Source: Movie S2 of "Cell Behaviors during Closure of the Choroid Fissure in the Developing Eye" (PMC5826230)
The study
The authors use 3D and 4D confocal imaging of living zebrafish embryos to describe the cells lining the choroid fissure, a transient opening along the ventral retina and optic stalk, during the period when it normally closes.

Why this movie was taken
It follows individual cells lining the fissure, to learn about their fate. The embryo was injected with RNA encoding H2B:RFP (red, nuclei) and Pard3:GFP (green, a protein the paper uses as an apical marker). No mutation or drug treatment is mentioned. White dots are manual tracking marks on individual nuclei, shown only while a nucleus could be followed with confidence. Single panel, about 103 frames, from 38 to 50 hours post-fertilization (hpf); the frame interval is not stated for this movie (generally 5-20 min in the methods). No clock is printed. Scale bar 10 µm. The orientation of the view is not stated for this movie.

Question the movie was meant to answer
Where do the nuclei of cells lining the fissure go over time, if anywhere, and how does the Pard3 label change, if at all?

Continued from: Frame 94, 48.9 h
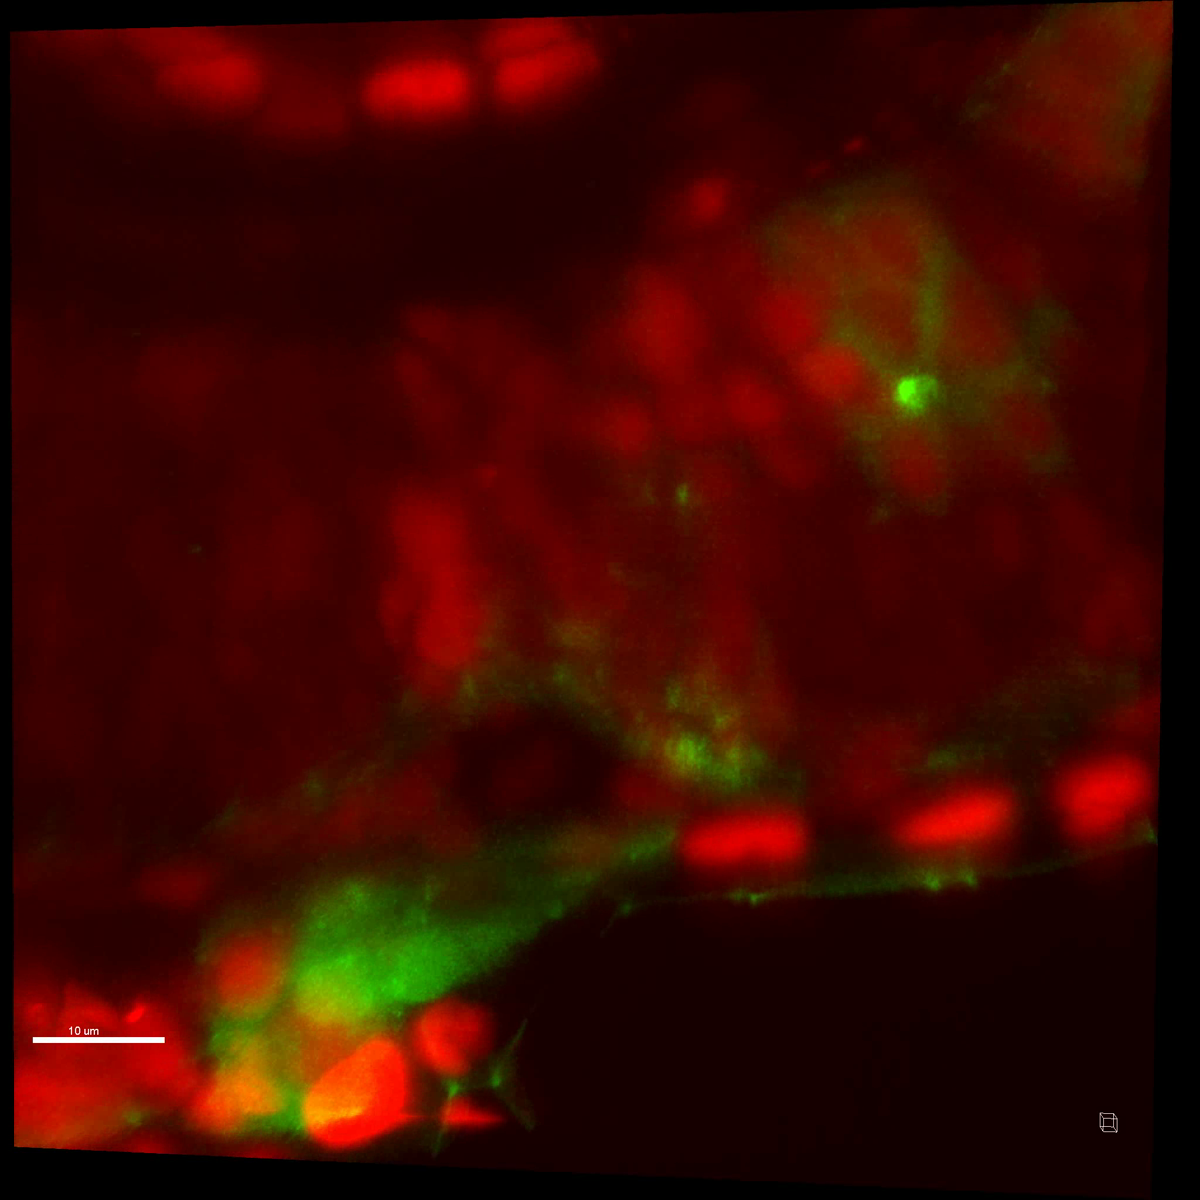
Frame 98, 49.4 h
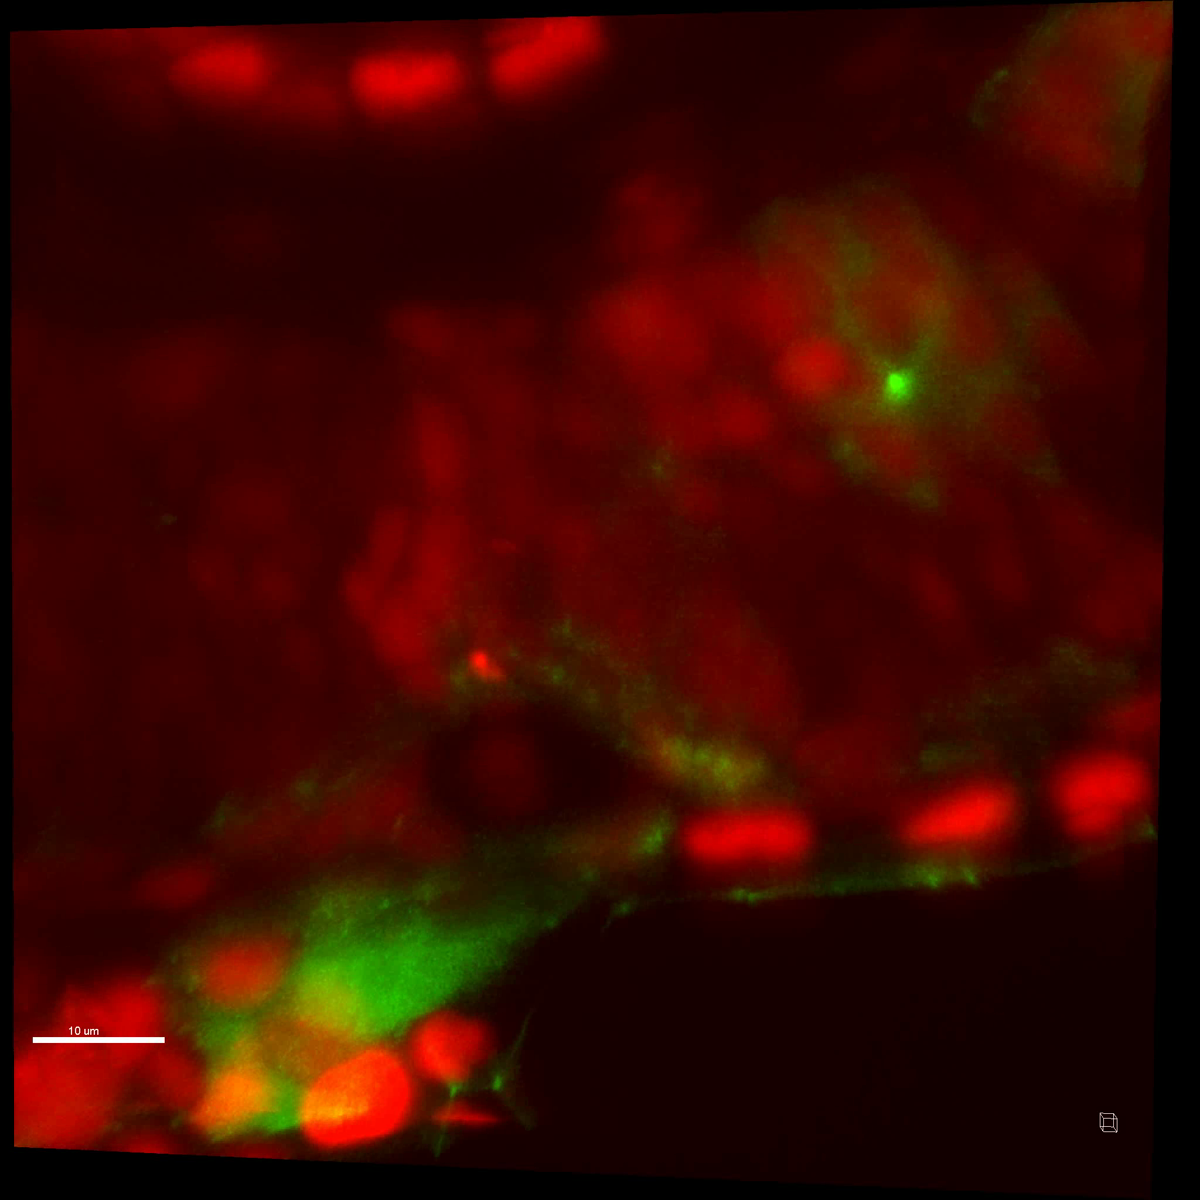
The Pard3-labelled apical surface tightens into a narrower line at the closing margin. At 48.9 h the opposite lip carries a broad, layered Pard3 clump; mostly between 49.2 and 49.4 h this becomes a slimmer, oblique band along the roof over the vessel, suggesting that apical faces are aligning. A small focus change could also do this. Pard3 is still not lost, and the vessel stays open, showing two dim bodies at 49.3 h and one at 49.4 h, as passing blood cells would.

The sibling-side nuclei keep their skinward reach near the roof, so the apical return holds. They shift about 3 µm away from the junction, partly with retinal drift, and resolve into several slender nuclei on the retinal side of Pard3. This fits crowded, elongated neuroepithelial cells, though it does not show which of them came from the margin.

The compact H2B fragment is again visible at the roof by 49.1 h, close to where it vanished at 48.9 h, and persists at 1–2 µm across. The same particle moving out of and back into view is the simplest reading; no intact nucleus was seen breaking up.

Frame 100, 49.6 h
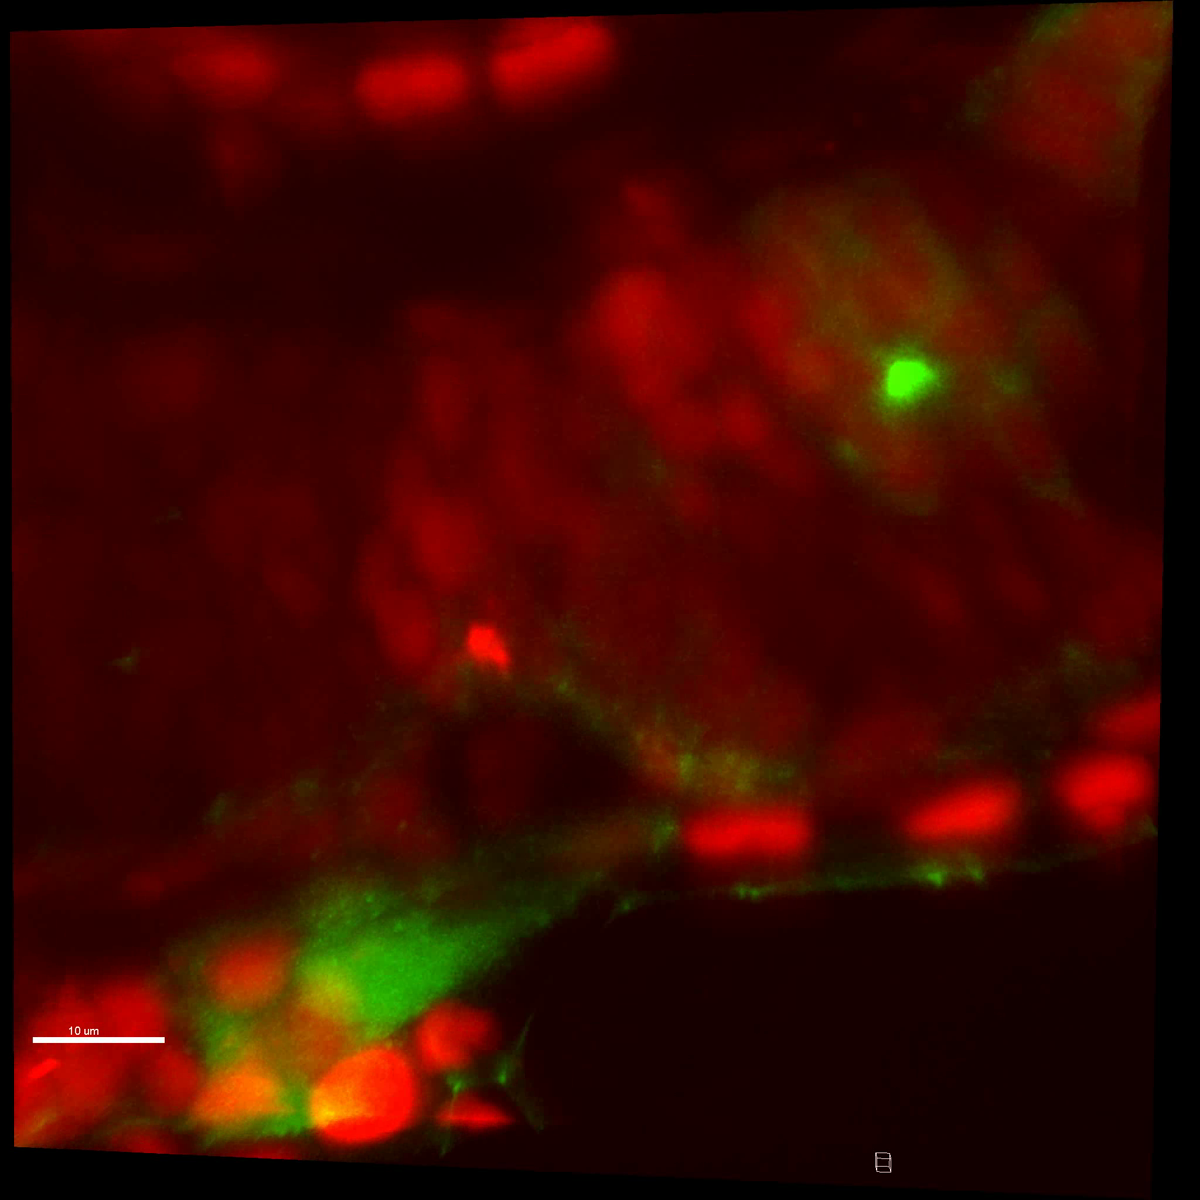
The closing margin holds its arrangement here, with Pard3 still along the roof over the vessel. The sibling-side nuclei stay crowded near the roof on its retinal side, neither retreating basally nor dispersing. On the opposite lip, the skinward Pard3 patch becomes fainter and more broken beside a small H2B-labelled area, but the slim band persists. Pard3 dims to a similar degree in apical retina away from the fissure, so this is not selective apical disassembly.

The compact H2B fragment at the roof grows from about 1.5 to 3 µm and shifts 1–2 µm lensward. Its size has varied like this before, so movement into focus is as likely as growth; its identity remains open.

In the retinal cluster, the Pard3 focus enlarges from about 2 to nearly 4 µm while the neighbouring spherical nucleus fades without visible daughters or fragments. The focus was already nearly 4 µm across at 49.2–49.3 h before shrinking at 49.4 h, so this is a fluctuation rather than new gathering of Pard3. The embryo moved during imaging at 49.5 h, briefly doubling lens and skin nuclei, so a depth shift could explain these brightness changes.

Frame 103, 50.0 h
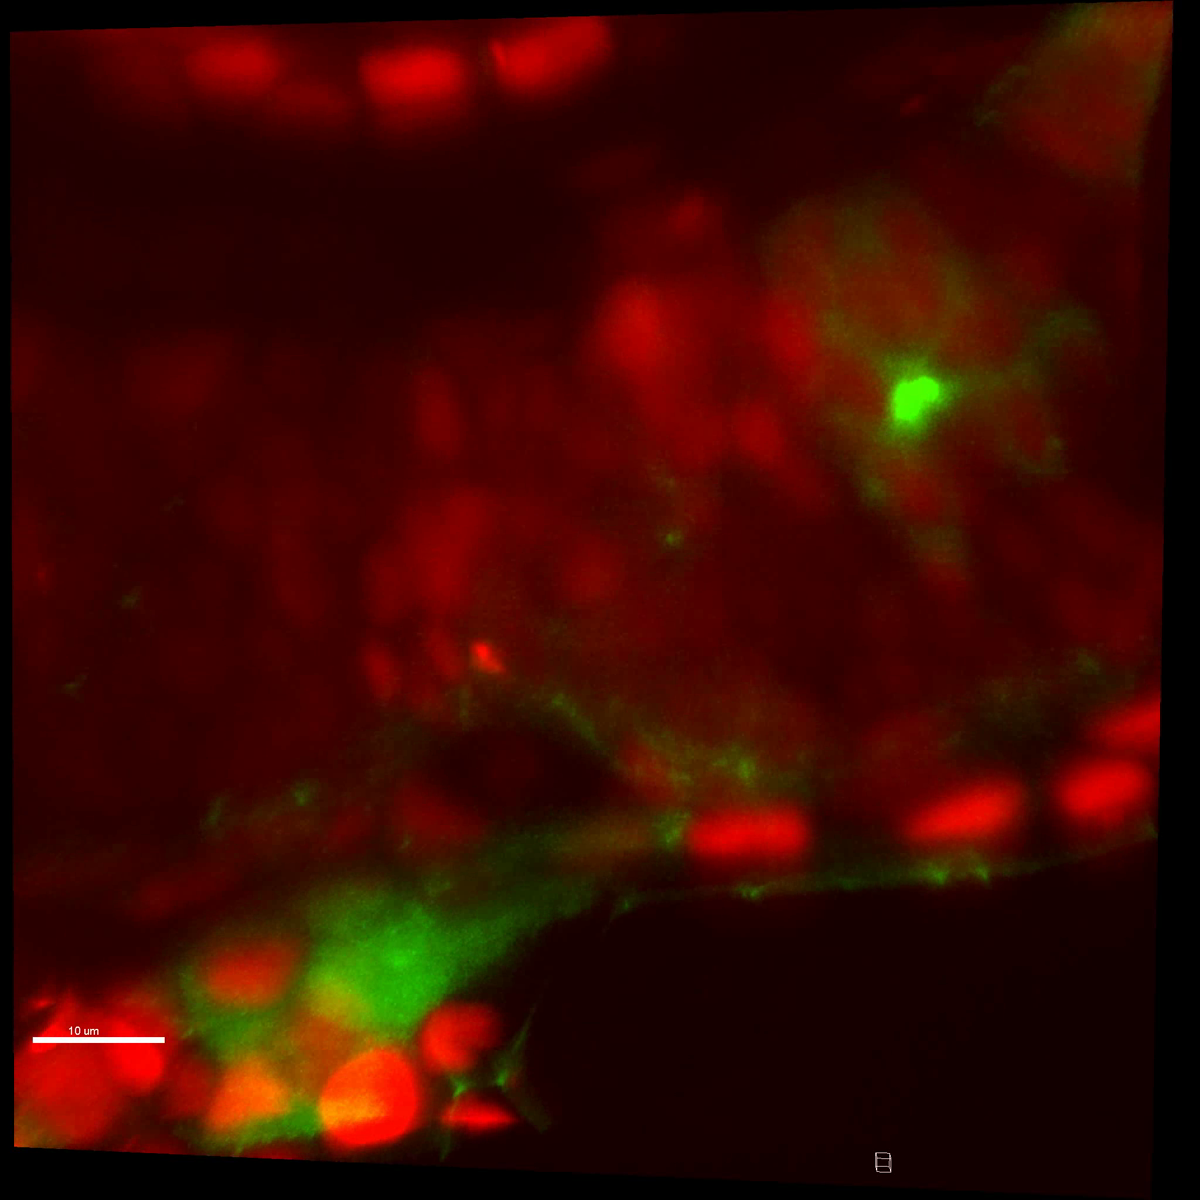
The fissure ends the movie with its lips joined by nuclei on the lens side and Pard3 confined to the outer side, the pattern expected of a fusing or newly fused margin, although membranes are not labelled. Pard3 lines a roof over the vessel, and its band on the opposite lip is crisp again at 50.0 h. Its lensward reach is about 8 µm less than at 38 h, and the band of nuclei between it and the lens is now over 20 µm deep. The remaining signal is fainter than at the start, but apical retina elsewhere has faded as much, so the retreat is better evidence of remodelling than the dimming. Sibling-side nuclei remain crowded near the roof, the nearest ending about 3 µm farther skinward. With no tracked cell left, final fates are not shown.

The H2B fragment is missing from the roof at 49.8 h, when a fainter compact body lies about 4 µm lensward, and is back at the roof at 49.9–50.0 h, smaller than at 49.6 h. Its earlier enlargement was therefore not lasting growth, and separate particles may be passing through focus.

In the retinal cluster, the Pard3 focus stays near 4 µm through 50.0 h, with faint labelled borders running to it and dim nuclei around it. Similar borders and a bright focus were present before, so this supports a standing rosette-like meeting of apices, or aggregation, rather than a new event.

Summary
The choroid fissure closes when two lips of folded epithelium meet beneath the lens. At each lip, retina turns into the outer layer, and Pard3 marks the apical face buried in the fold. At 38.0 h the lower tracked nuclei on the two lips stood about 16 µm apart, and a probable hyaloid vessel ran from beneath the lens into the gap. A retinal cell near one lip probably divided at 38.4–38.5 h and a lip cell at 39.1 h. The lips then approached in steps: the lower nuclei were about 13.5 µm apart at 39.1 h, 10.5 µm by 39.6 h, back to 12 µm at 40.5 h and 9 µm by 41.3 h. They met on the lens side first, and by 39.9 h the vessel column was pinched, leaving a round lumen on the skin side. From 41.3 to 44.4 h the lensward seam filled with nuclei. The facing Pard3 streaks closed to about 5 µm by 42.8 h and 4 µm by 44.4 h, formed an arch by 45.9 h and a patchy roof over the vessel by 47.4 h. Pard3 meanwhile withdrew about 8 µm toward the skin. The open space below is probably the displaced vessel, not unclosed fissure; fusion is likely but unproven without a membrane marker.

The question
The movie answers this in part. Tracked nuclei did not migrate far; they slid several micrometres to and fro and changed order (39.9–44.4 h). On the sibling-side lip all three ended lensward of Pard3: the lower one went from about 3 µm skinward of the Pard3 tip at 38.0 h to about 7 µm lensward at 46.7 h. That fits entry into neural retina, as shown for margin cells elsewhere (PMC7215994). The opposite-lip nucleus stayed within its hook until lost after 42.8 h; the siblings were lost after 44.2 h. Final fates are therefore unproven. Pard3 changed from two hooks (38.0 h) to facing streaks (42.8–44.4 h) to a roof along the outer retina (47.4–50.0 h), withdrawing from the lens side. Its overall dimming was matched in apical retina elsewhere, so dilution or depth could explain that part, but not the change in arrangement.

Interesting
1. The lips closed over a vessel. The dim bodies in the rounded space changed almost every frame while nearby retinal nuclei stayed recognizable, as expected of blood cells in a lumen. Other work suggests the margins use the vessel as a scaffold (PMC7215994). Confidence is moderate to high for a vessel, low for a role here. Imaging this view with endothelial and blood-cell reporters, and in embryos lacking vessels, would test it.

2. A lip cell probably divided at 39.1 h, but the lips had begun to approach by 38.8 h, so division did not start closure. It might still loosen or crowd the margin. The division is fairly secure; its role is a guess. Briefly blocking the cell cycle, with a membrane marker to measure the gap, would test it.

3. A compact H2B fragment flickers at the junction from 46.1 h to 50.0 h. Apoptosis was not found in the zebrafish fissure in other studies (PMC7829581), so imaging stress, debris or a phagocyte are alternatives; microglial precursors are known to enter the eye through the fissure (PMC8651297). Confidence in any one is low. Annexin V with an mpeg1 reporter, and caspase-3 staining in unimaged embryos, would separate them.

